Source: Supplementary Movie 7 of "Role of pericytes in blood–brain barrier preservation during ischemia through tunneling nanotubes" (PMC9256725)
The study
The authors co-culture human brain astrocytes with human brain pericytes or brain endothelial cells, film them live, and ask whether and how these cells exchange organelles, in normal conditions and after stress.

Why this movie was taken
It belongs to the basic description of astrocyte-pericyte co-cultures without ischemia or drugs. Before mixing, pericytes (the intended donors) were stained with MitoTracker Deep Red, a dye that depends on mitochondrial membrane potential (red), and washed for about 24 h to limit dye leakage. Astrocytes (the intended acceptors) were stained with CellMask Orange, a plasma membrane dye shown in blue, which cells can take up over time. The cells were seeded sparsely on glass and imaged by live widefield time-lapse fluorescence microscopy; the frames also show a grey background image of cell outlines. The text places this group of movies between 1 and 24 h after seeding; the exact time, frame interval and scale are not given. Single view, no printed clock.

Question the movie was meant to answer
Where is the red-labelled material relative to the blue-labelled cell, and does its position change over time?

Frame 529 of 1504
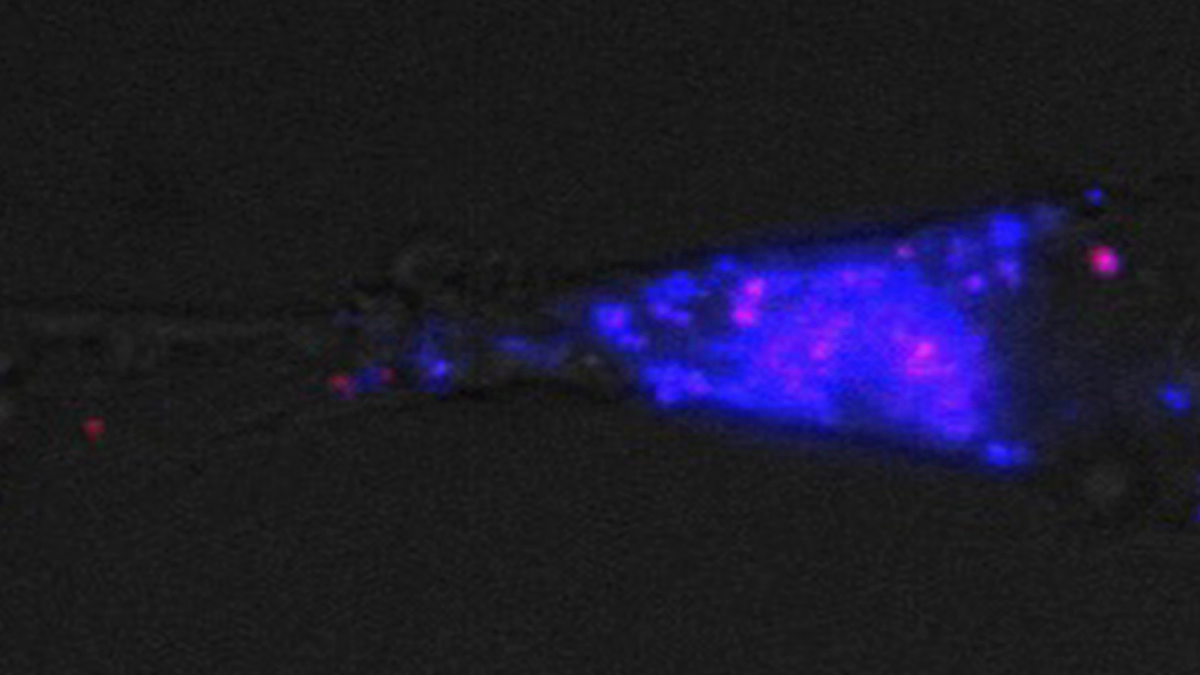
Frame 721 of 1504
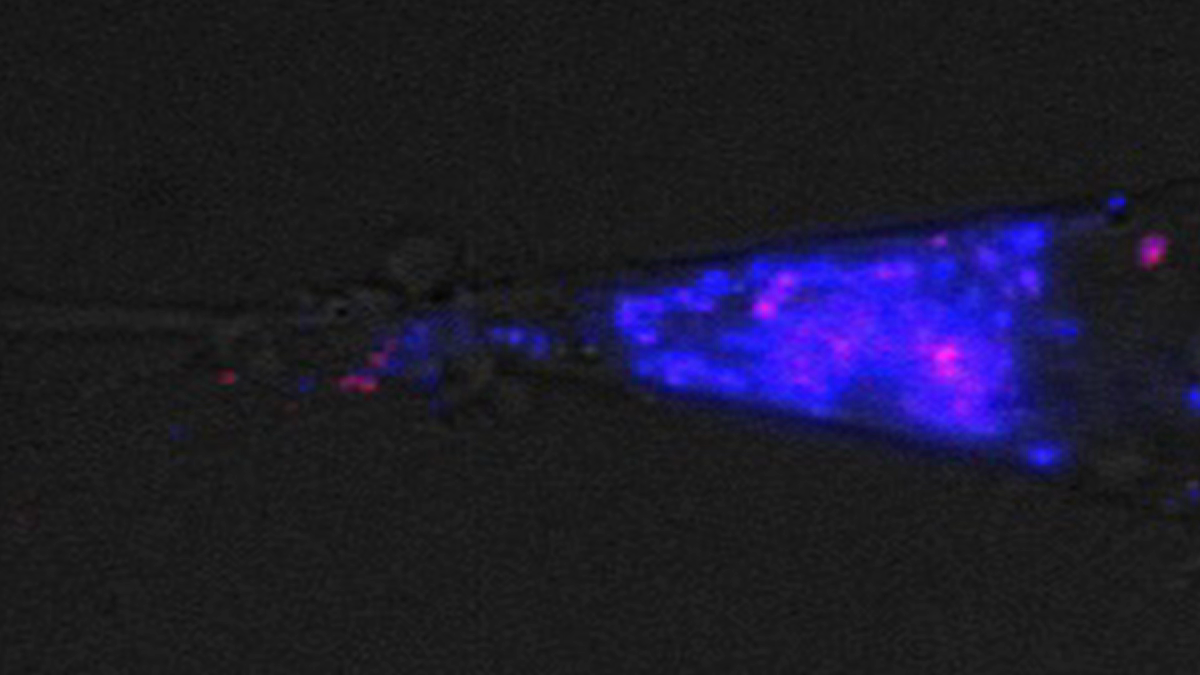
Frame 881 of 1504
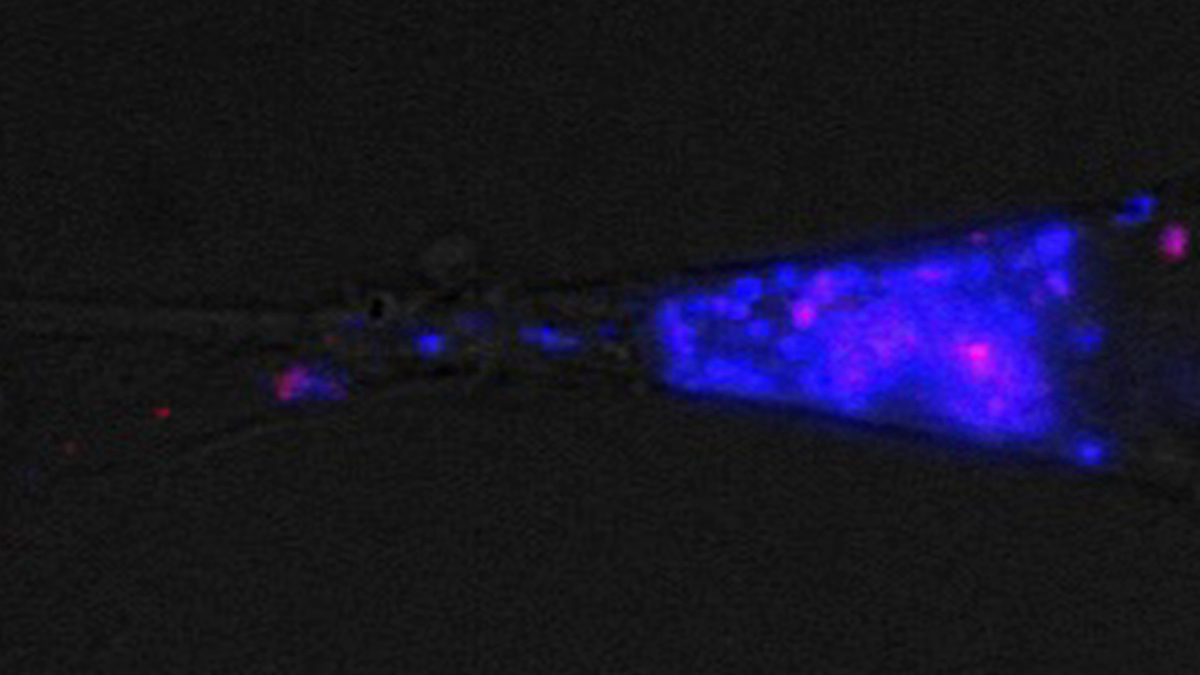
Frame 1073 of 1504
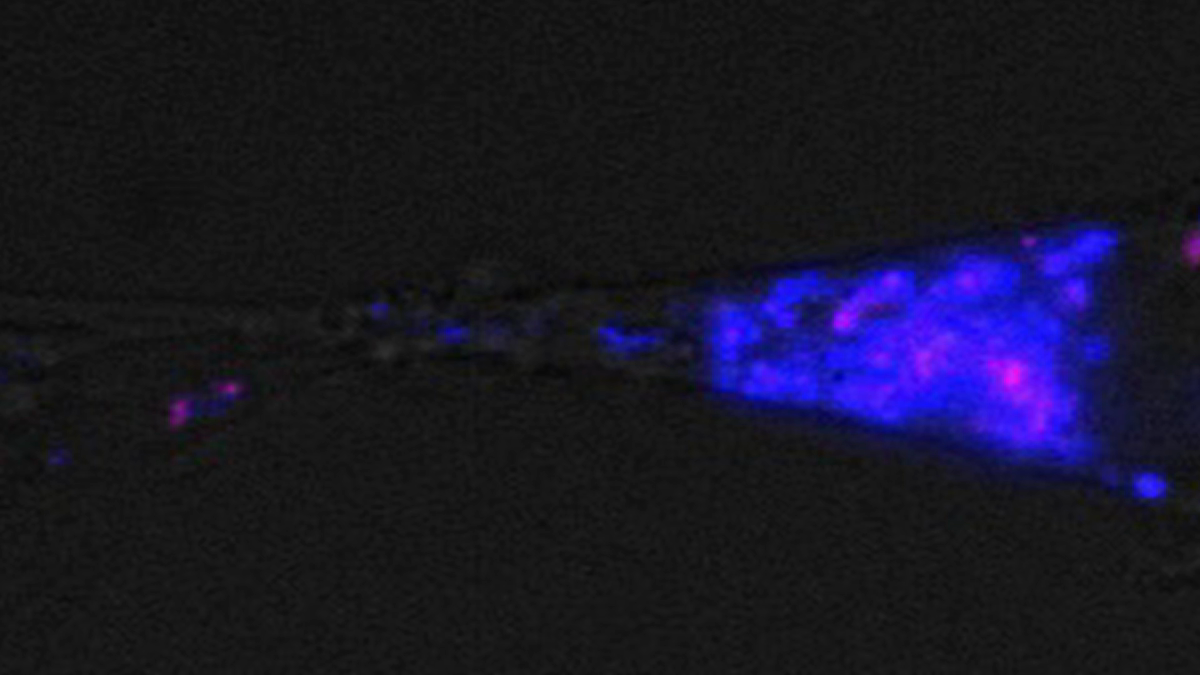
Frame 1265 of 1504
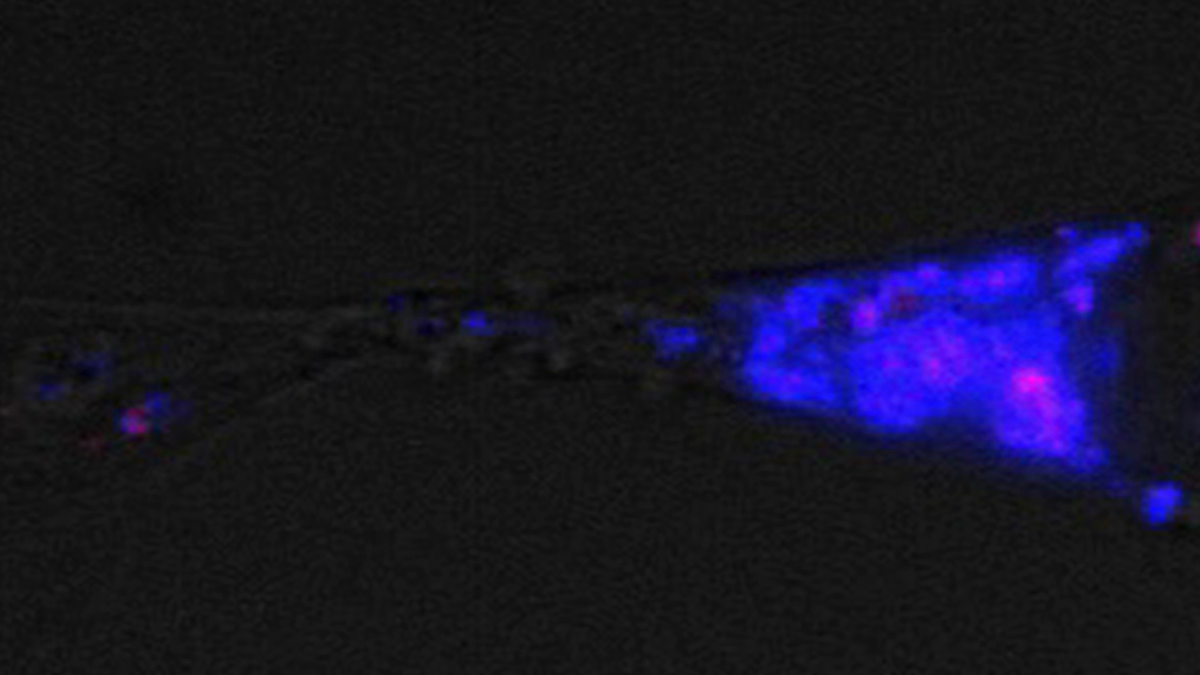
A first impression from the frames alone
A MitoTracker cluster enters the tail's CellMask puncta and backs out carrying clear CellMask: possible removal of astrocyte material. Seen: at 721-723 the specks beside the tail are mainly MitoTracker-positive. At 766-808 they lie among the tail's CellMask puncta. At 851-881 a compact double-labelled clump backs out, and the tail keeps fewer, more separate CellMask puncta. Inference: the clump may have taken astrocyte membrane with it (trogocytosis-like nibbling, shed tail membrane, or a pericyte process touching and withdrawing). That would be transfer opposite to the one being tested. Caution: the cluster already carried some CellMask around 511-529, and focus differs between frames, so a real gain is not proven.

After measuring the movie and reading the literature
Dyed cluster leaves astrocyte tail; nibbling not shown
In one event, a cluster of mitochondria spends about two minutes among dyed vesicles at the tail of an astrocyte and leaves with about twice as much dye, but it carried dye beforehand and the images cannot show whether anything crossed from one cell to another.

The decisive tests, namely who owns the process and whether anything crossed a cell boundary, cannot be run on these single-plane merged images. What follows concerns one event in one recording.

The event is real. Movie 7 holds 188 acquisitions repeated to 1504 frames and is a crop of Movie 6 (r=0.997), which supplies time, scale and surrounding cells. Over about two minutes red specks merge with a CellMask patch at the astrocyte's tail, and a double-labelled clump separates and moves about 6 um away.

The first reader's contrast between a red cluster before and a blue-carrying one after is too strong. The cluster was double-labelled from about 472 to 607, and blue-only puncta moved in the same process at 310-328. Its CellMask does rise 2.4-fold, without overlap between 16 acquisitions before and 9 after. MitoTracker rises 1.8-fold as well, and the blue/red ratio goes from 1.6 to 2.2 with overlapping ranges. The clump became a larger group of organelles. Arriving red specks carry little blue, so some blue vesicles probably left the tail-side patch with it. This counts against a purely unchanged clump, one of the reader's own refutation criteria.

The tail measurement is weak. It falls 19%, against 15% for the whole body; its sharpest fall precedes the visit and coincides with blurring.

Surrounding cells give context but not proof. Three bright red pericytes show almost no blue puncta in ten sampled acquisitions, and bleed-through is excluded. Two of two sparsely labelled cells elsewhere hold both labels without visibly touching this tail, though their identity is unknown. One pericyte process at the astrocyte's front withdraws its red without visibly carrying blue, but a faint blue punctum lies on the thread, so it is not a clean negative. Blurred blue bodies on pericytes in movies 3 and 5 could be uptake or overlap.

The most economical reading is regrouping of endocytosed CellMask vesicles and mitochondria in a process that already held both; the later loosening of the clump fits this. That it happened within one cell is inference. The source paper reports CellMask internalisation and mitochondria beside CellMask vesicles in astrocytes, not this event, and its leak control covers MitoTracker only. Transfer of CellMask without intact vesicles is known. No second case was seen in sampled frames of four other movies.

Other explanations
1. Membrane nibbling by a pericyte process (about 8%). For: clump blue 2.4x, tail -19%. Against: blue present beforehand; the clump comes apart later; tail loss is close to the whole-cell fall of 15%. Only partial contrary evidence from other contacts: 1 pericyte process reaching the same astrocyte's front withdrew its red without carrying off visible blue, but a faint blue punctum lay at the top of the connecting thread at acquisitions 110-141, so this is not a clean negative.

2. Astrocyte vesicles passing into another cell through an open bridge (about 12%). For: net movement away from the astrocyte body, later joining other blue puncta at far left. In other movies blurred blue bodies lie on pericytes (movie 5; movie 3), which could be uptake or overlap. Against: no change of cell is visible.

3. Focus or projection only (about 15%). For: the patch blurs at about 583-727 and then sharpens; totals in a lamella change 4.7x (blue) and 7x (red) within minutes. Against: the clump gain holds in both encodings and at three thresholds.

4. Red-to-blue bleed-through: rejected. Pixels of bright red pericytes (R>150) show blue of 1.2-1.6 grey levels in all 10 sampled acquisitions.

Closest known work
Nearest: PMC9256725 (opened; source) already reports CellMask vesicles and pericyte mitochondria together in astrocytes with the same cells and dyes. Left as new: only the single movement of one mixed cluster out of the tail, with a CellMask increase of unresolved origin.
PMC13578765 (opened, passages): two-way mitochondrial transfer between glioblastoma cells and astrocytes through TNT; different cells, genetic tags, quantified.
PMC5699187 (opened, CellMask passages): CellMask is not specific to vesicle membrane and vesicle-poor fractions also transfer it; a caution for using it as proof of membrane removal, not a cell co-culture.
PMC3302868 (search entry only, not opened): two-way vesicle, protein and mitochondria transfer by TNT in mesothelioma.
PMC7956485 (search entry only, not opened): trogocytosis review.
Searches 22, 23, 28, 29, 30, 36 returned no paper on pericytes removing astrocyte membrane.

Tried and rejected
Counting 1504 frames as independent: only 188 acquisitions.
Automatic red-mask division of blue: unreliable while tail and clump overlap; only separated intervals compared.
Bleed-through: rejected.
Conservation of summed blue as proof of transfer: not usable, because of focus, whole-cell decline and clipping (1.2-1.7% of pixels).
Lamella totals as a quantitative control: they change as material enters view.
Claim in my first draft that the pericyte contact at the astrocyte's front gained no blue: narrowed. Closer viewing shows a faint blue punctum on the thread at acquisitions 110-141. The other blue spot counted in that window lies near x=580, away from the pericyte.
Claim that the process resembles an acceptor astrocyte: kept only as inference; cell identity is unknown.
Brightfield tracing of the boundary: ambiguous.

